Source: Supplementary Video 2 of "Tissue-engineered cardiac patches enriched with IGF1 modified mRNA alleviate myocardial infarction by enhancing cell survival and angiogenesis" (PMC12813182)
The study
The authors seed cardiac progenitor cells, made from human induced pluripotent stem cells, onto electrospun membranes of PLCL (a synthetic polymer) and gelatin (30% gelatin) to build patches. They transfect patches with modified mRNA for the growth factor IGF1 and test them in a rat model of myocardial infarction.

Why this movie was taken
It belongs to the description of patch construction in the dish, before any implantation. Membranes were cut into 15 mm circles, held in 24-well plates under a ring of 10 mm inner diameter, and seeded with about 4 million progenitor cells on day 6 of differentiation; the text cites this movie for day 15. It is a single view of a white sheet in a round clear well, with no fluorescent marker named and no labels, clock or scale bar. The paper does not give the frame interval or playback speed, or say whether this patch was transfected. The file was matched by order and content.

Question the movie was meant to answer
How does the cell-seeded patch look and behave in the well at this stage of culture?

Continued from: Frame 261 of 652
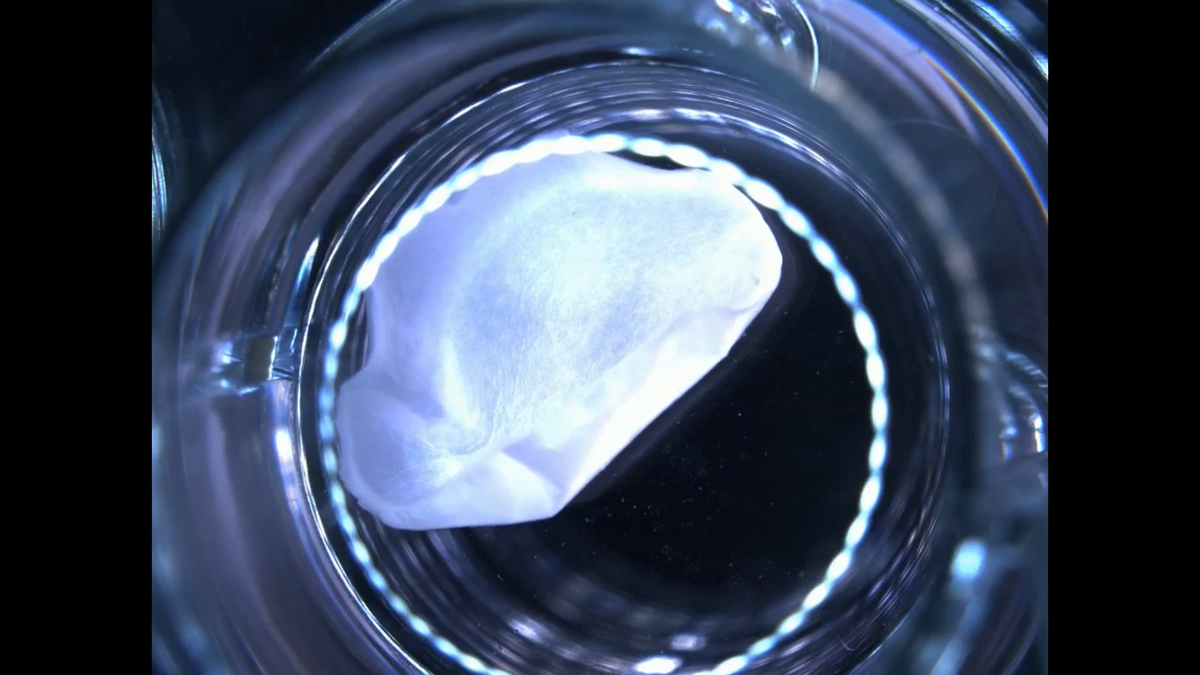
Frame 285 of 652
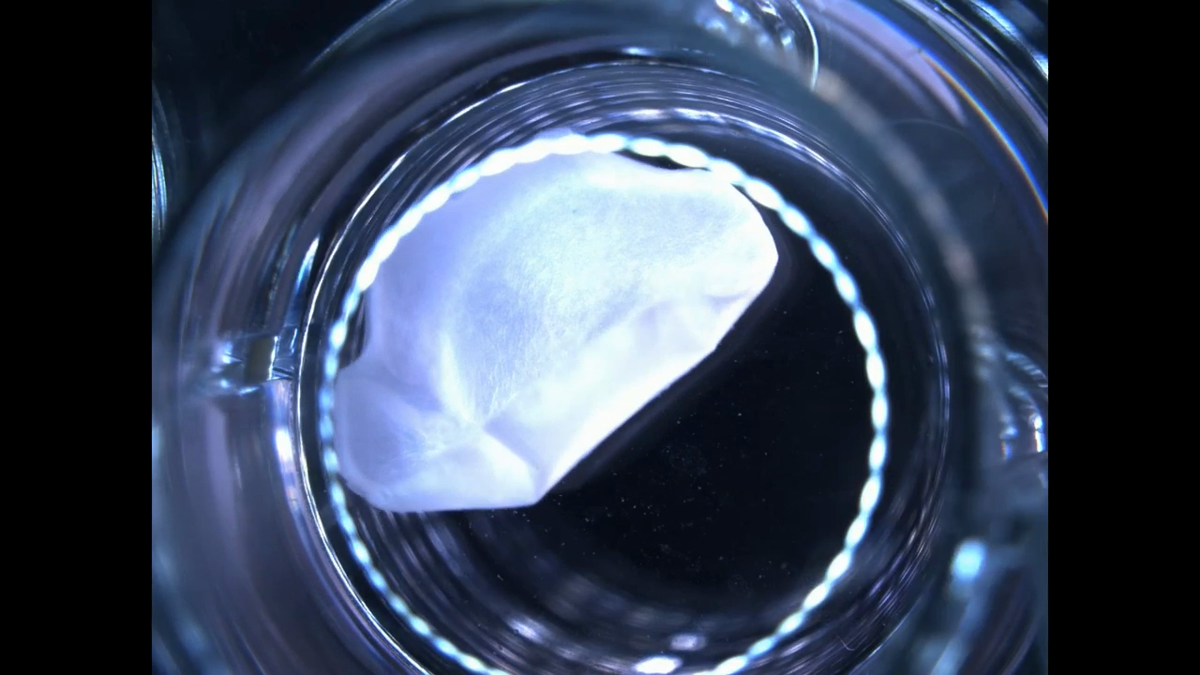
The cells probably fire the awaited twitch, so the pause was a slightly late beat rather than a missed one. Soon after the last frame the flap sweeps over the textured zone and hides the pit, covering most of its travel within a few frames, while the creased corner draws in. The fold is deepest near frame 273, stays almost as deep for several frames, and is now only partly reopened.

Such a fast rise fits calcium release triggered nearly together across coupled cells. The rounded peak suggests tension falling gradually as calcium is cleared, although drag and the stiff crease could also hold the fold; whether it lasts longer than in earlier beats is too subtle to call.

The gap from the previous peak is about 71 frames, against about 65 before. That could be normal variation in how quickly pacemaking cells reach threshold; one longer interval does not establish slowing.

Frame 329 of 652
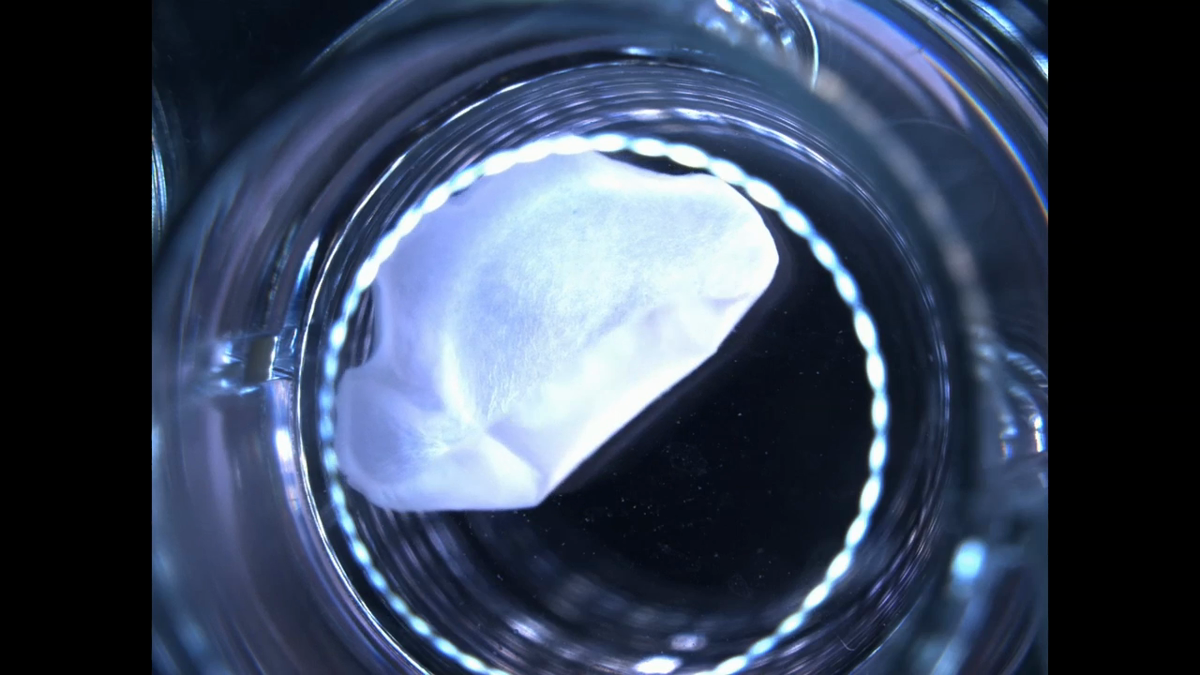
The cells probably finish one relaxation, rest, then begin another twitch. The flap first draws back, uncovering the textured zone and the pit, and then holds almost still for much of the interval, as expected while calcium is low and ion channels recover. Shortly before the current frame it sweeps about halfway inward and covers the curved ridge beside the pit. This onset suits a peak some 65 to 71 frames after the last, so the previous longer gap does not look like the start of slowing, though the new peak is not yet visible.

The flap now covers about as much as it did at the previous frame, yet the far margin is drawn in and scalloped, whereas then it was spread. The same fold thus occurs under different tension: active shortening of the textured zone probably pulls the rim in early, while in relaxation the rim recovers before the stiff, drag-slowed flap. Excitation starting nearer that margin could also contribute, but this view cannot map its spread.

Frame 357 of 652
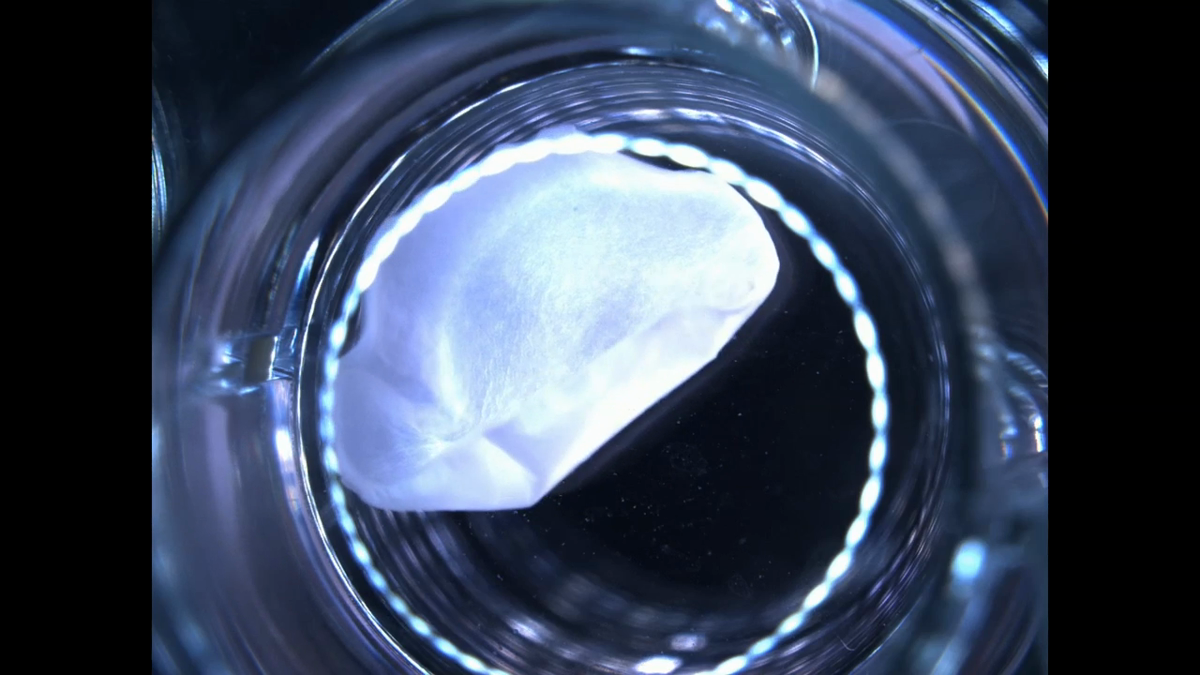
The cells probably complete the twitch that had begun and are now well into relaxation. The flap folds a little deeper over the textured zone and lifts the creased corner, peaking around frames 338-343. It then turns back without a plateau, and the pit is just re-emerging beside the fold. That puts the peak about 65-70 frames after the last, within the earlier range, so the one longer interval now looks like ordinary beat-to-beat variation in pacemaking rather than slowing.

The far margin is most drawn in at first, but its scallops are already loosening while the flap is near its deepest, and by the current frame the rim has spread. This order supports the idea that the rim follows falling cell tension more closely, while the stiff, drag-slowed flap lags. Active tension has therefore probably passed its maximum before the fold does, although cells near the margin relaxing earlier could give the same sequence.

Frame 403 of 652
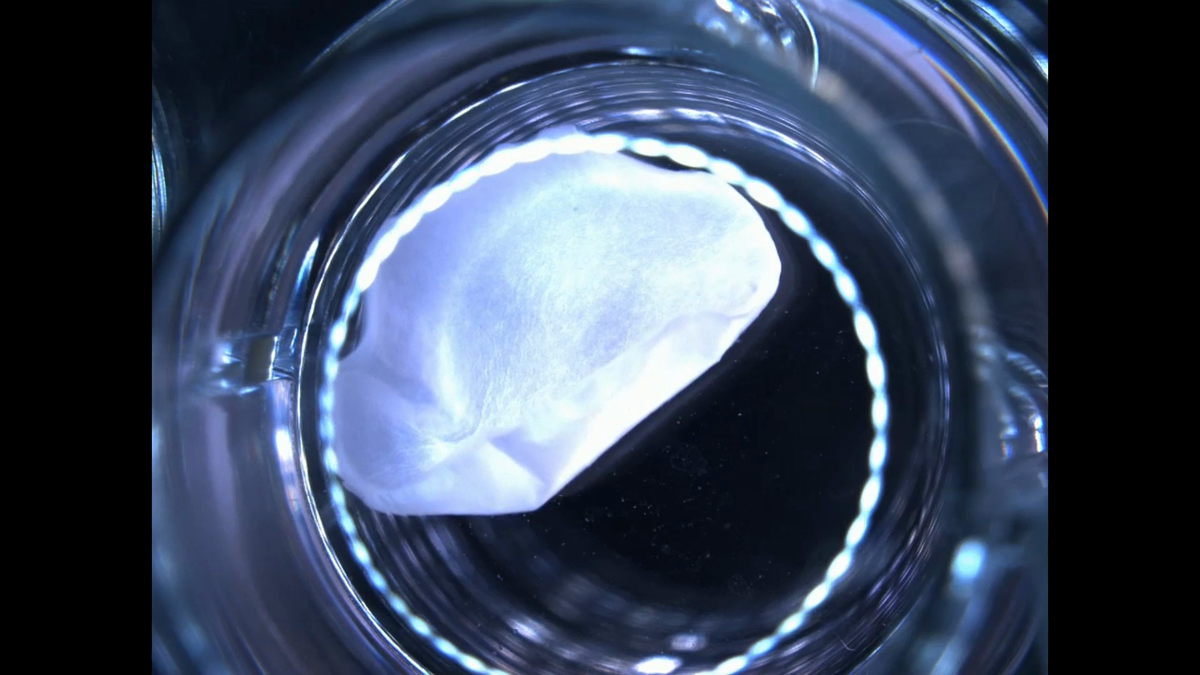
The cells probably spend this interval in diastole, with no new twitch, while the scaffold finishes recoiling. The flap draws back a little more from the textured zone, mostly early on. The pit and the curved ridge by the creased corner come clear, the corner eases outward, and the sheet then holds nearly still. Once calcium has fallen and most cross-bridges have let go, only slow settling of the elastic fibres against drag should remain, and this movement matches that.

The patch returns to much the same partly folded shape as in earlier rests, so repeated bending is not visibly adding to the fold, and there is no sign of cells failing to relax.

About 60-65 frames have passed since the last peak without a closure starting. A beat on the shorter spacing is therefore probably ruled out, but one like the earlier 71-frame gap is still possible if the cells fire very soon. A longer pause would suggest that pacemaking varies more than seen so far.

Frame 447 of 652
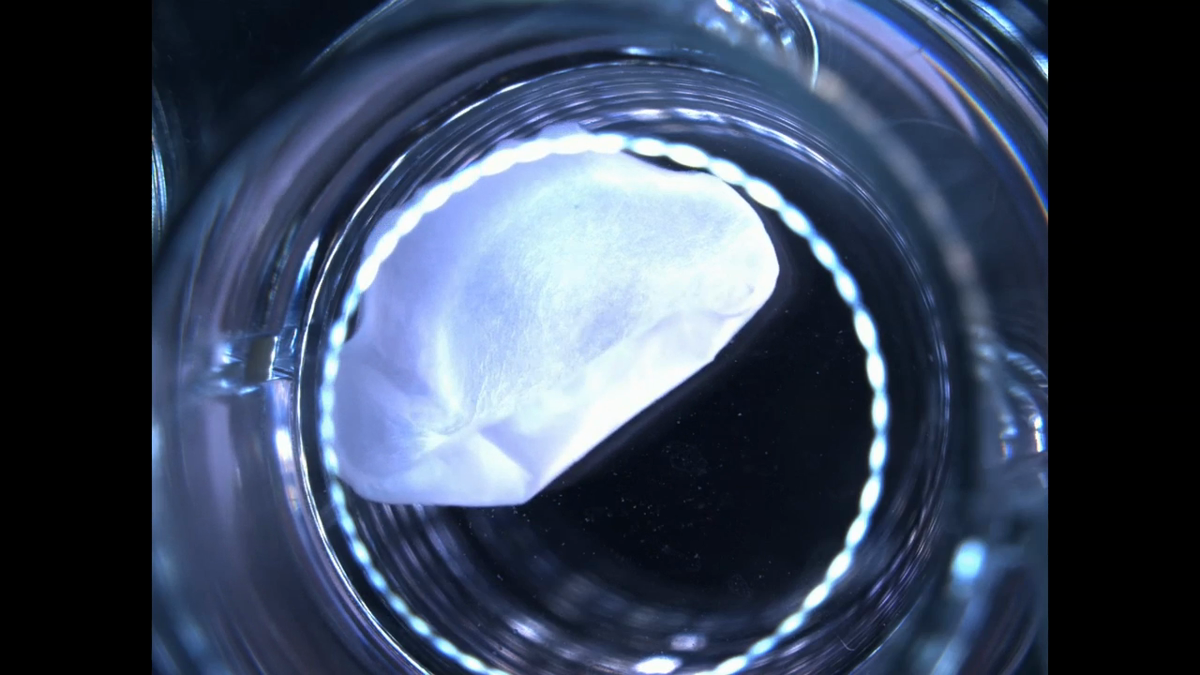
The cells probably fire a distinctly late twitch and are now well into relaxing. The patch stays at rest until about frame 410. The flap then sweeps over the textured zone, hides the pit and draws in the far margin, and the fold is deepest around frames 425-432. The flap reopens quickly at first, then creeps. The pit is clear again, the rim has spread, and flap and creased corner have together regained nearly nine-tenths of their travel. The patch has also turned by another 1.7 degrees as it reopened, the same step as after earlier beats despite the longer wait, so the turning follows beats rather than elapsed time.

This peak comes about 85-90 frames after the last, against roughly 65-71 before, so the spacing varies more than the earlier notes suggested. The delay falls in the rest before closure, which points to pacemaking cells taking longer to reach threshold rather than slower contraction. Cooling outside the incubator could slow them, as it does other stem-cell-derived cardiomyocytes (PMC10098744), but that is a guess. Once triggered, the sheet still bends as a unit, so coupling between cells appears preserved. One long gap does not establish a slowing trend.

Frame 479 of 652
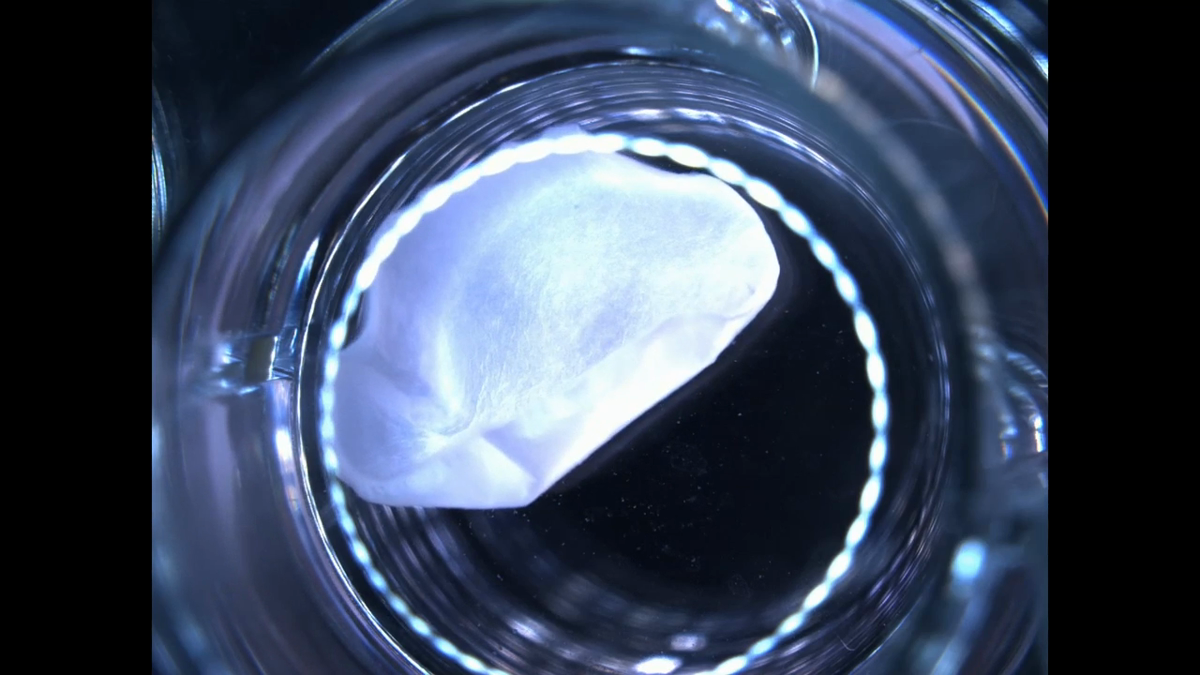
The cells are probably in diastole for most of this interval: the flap draws back only slightly from the textured zone, mostly early on. The creased corner eases outward with it by a small amount, and the patch then holds almost still. At the very end the far margin and the flap edge slightly inward again, so the next twitch is probably just starting.

Before that, the sheet had settled in much the same partly folded shape as in earlier rests, with the pit exposed, though turned a little further in the well. The late beat therefore left no obvious residual contracture, as expected if the cells still clear calcium fully between beats.

About 50 frames have passed since the last peak, so an onset now fits the shorter spacing: a peak near frames 490-503 would mark a return to the 65-71 frame gap and argue against steadily slowing pacemaking. That peak is not yet visible.

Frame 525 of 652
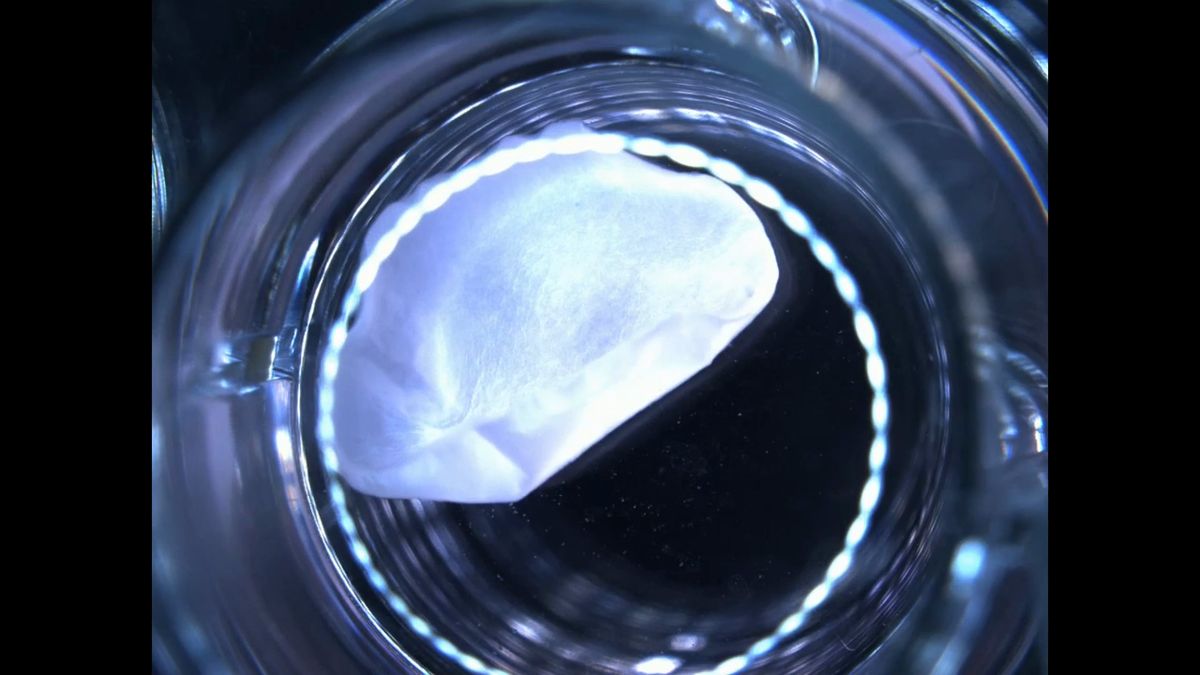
The cells probably carry through the twitch that was starting and are now in late relaxation, so the long pause before the previous beat was not the start of steady slowing. The flap covers the textured zone and hides the pit within about eight frames, and is deepest around frames 487-495. That peak comes roughly 60-70 frames after the last, back near the usual spacing. Variable time to threshold in the pacemaking cells explains this better than progressive cooling or fatigue.

The far rim has largely spread again by about frame 502, while the flap is still deeply folded. This again suggests that cell tension falls before the stiff fold gives way. The flap then reopens quickly, uncovering the pit, and later only creeps, with the creased corner recovering in step. The corner now sits further in than at the previous rest because the whole patch has turned again during reopening. The fold is as deep as in earlier closures, so neither coupling nor contraction is visibly failing, although fold depth cannot measure force.

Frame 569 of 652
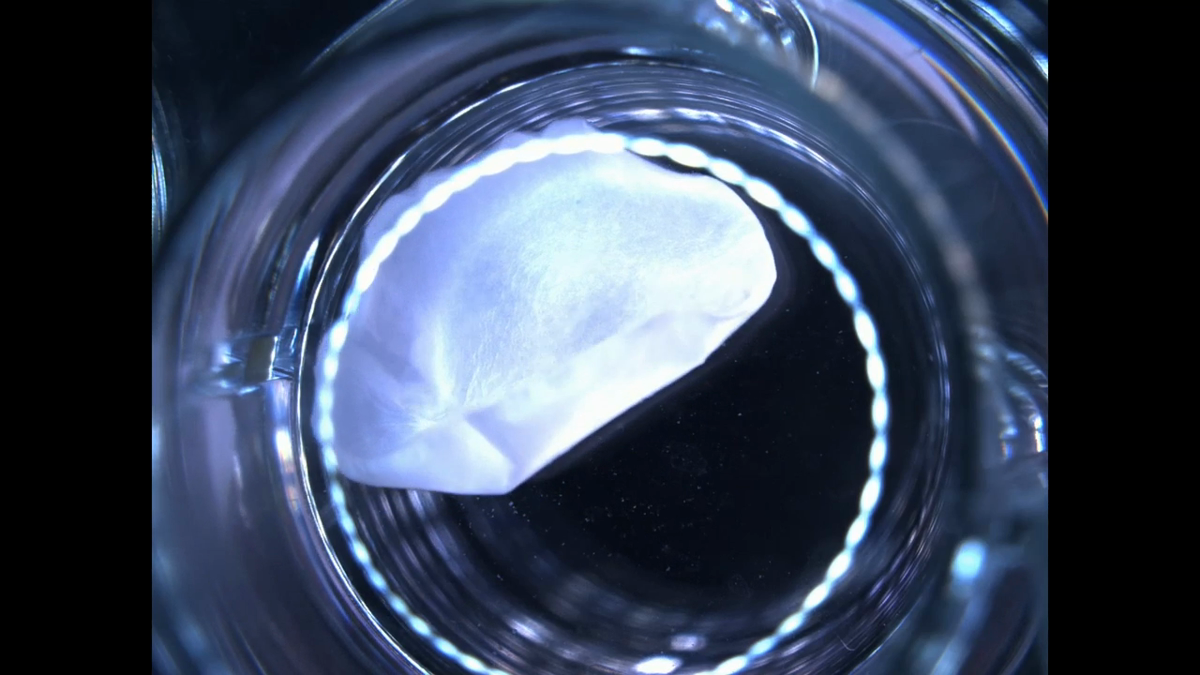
The cells probably rest, fire another twitch and are now relaxing. The flap barely moves until about frame 543, then advances over the textured zone, hides the pit and draws in the creased corner. It is deepest near frame 561 and has already swung back far enough for the pit to start re-emerging. The peak falls about 67 frames after the last, so the cells keep a loose rhythm, as expected if pacemaking cells vary in time to threshold.

Closure takes roughly 15 frames, much as in several earlier beats, and the fold reaches its usual depth, so there is no sign of weaker or less synchronous shortening. The first part of reopening is about as quick as closing; the slow part of each cycle is the long creep that follows. The repeated cycle is therefore stronger evidence for a twitch than any difference in speed between the two strokes, especially as the picture refreshes only about every five frames.

The far rim has already spread again, though still scalloped, while the flap remains partly folded. This again suggests that the stiff fold outlasts the cells' tension. The patch has turned once more as it reopened.

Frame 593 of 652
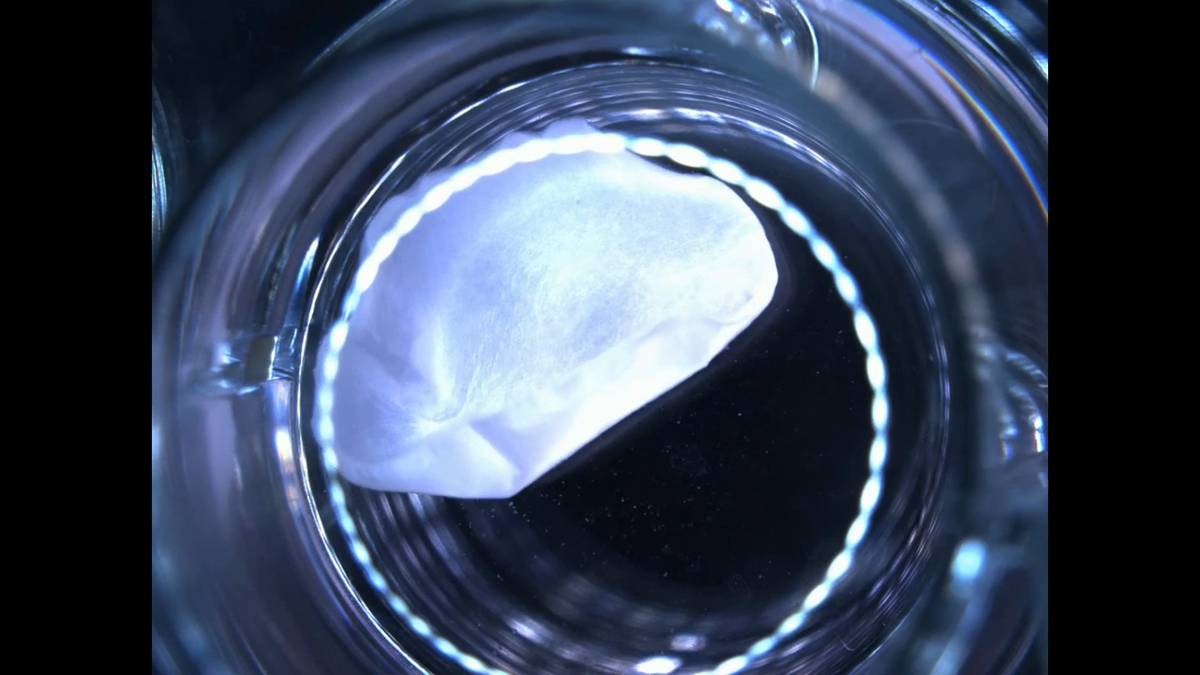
The cells are probably at low tension again, finishing this beat with no new twitch while the scaffold recoils. The flap eases a little further off the textured zone, so the pit and its curved ridge stand clearer, and the creased corner slides slightly outward with it. This slow creep after the quick first part of reopening again fits elastic fibres settling against drag, with most cross-bridges already detached. The patch keeps the orientation it reached as the fold reopened, and shows no obvious residual contracture.

The far rim keeps the small scallops noted at the previous frame, almost unchanged, even as flap and corner settle. Those remaining points are probably set creases in the membrane, so only the larger drawing-in of the rim should be read as a sign of cell tension.

Only about 30 frames have passed since the peak, so quiet is expected here. If the loose 65-75 frame rhythm holds, the cells should next close the fold around frames 627-637.

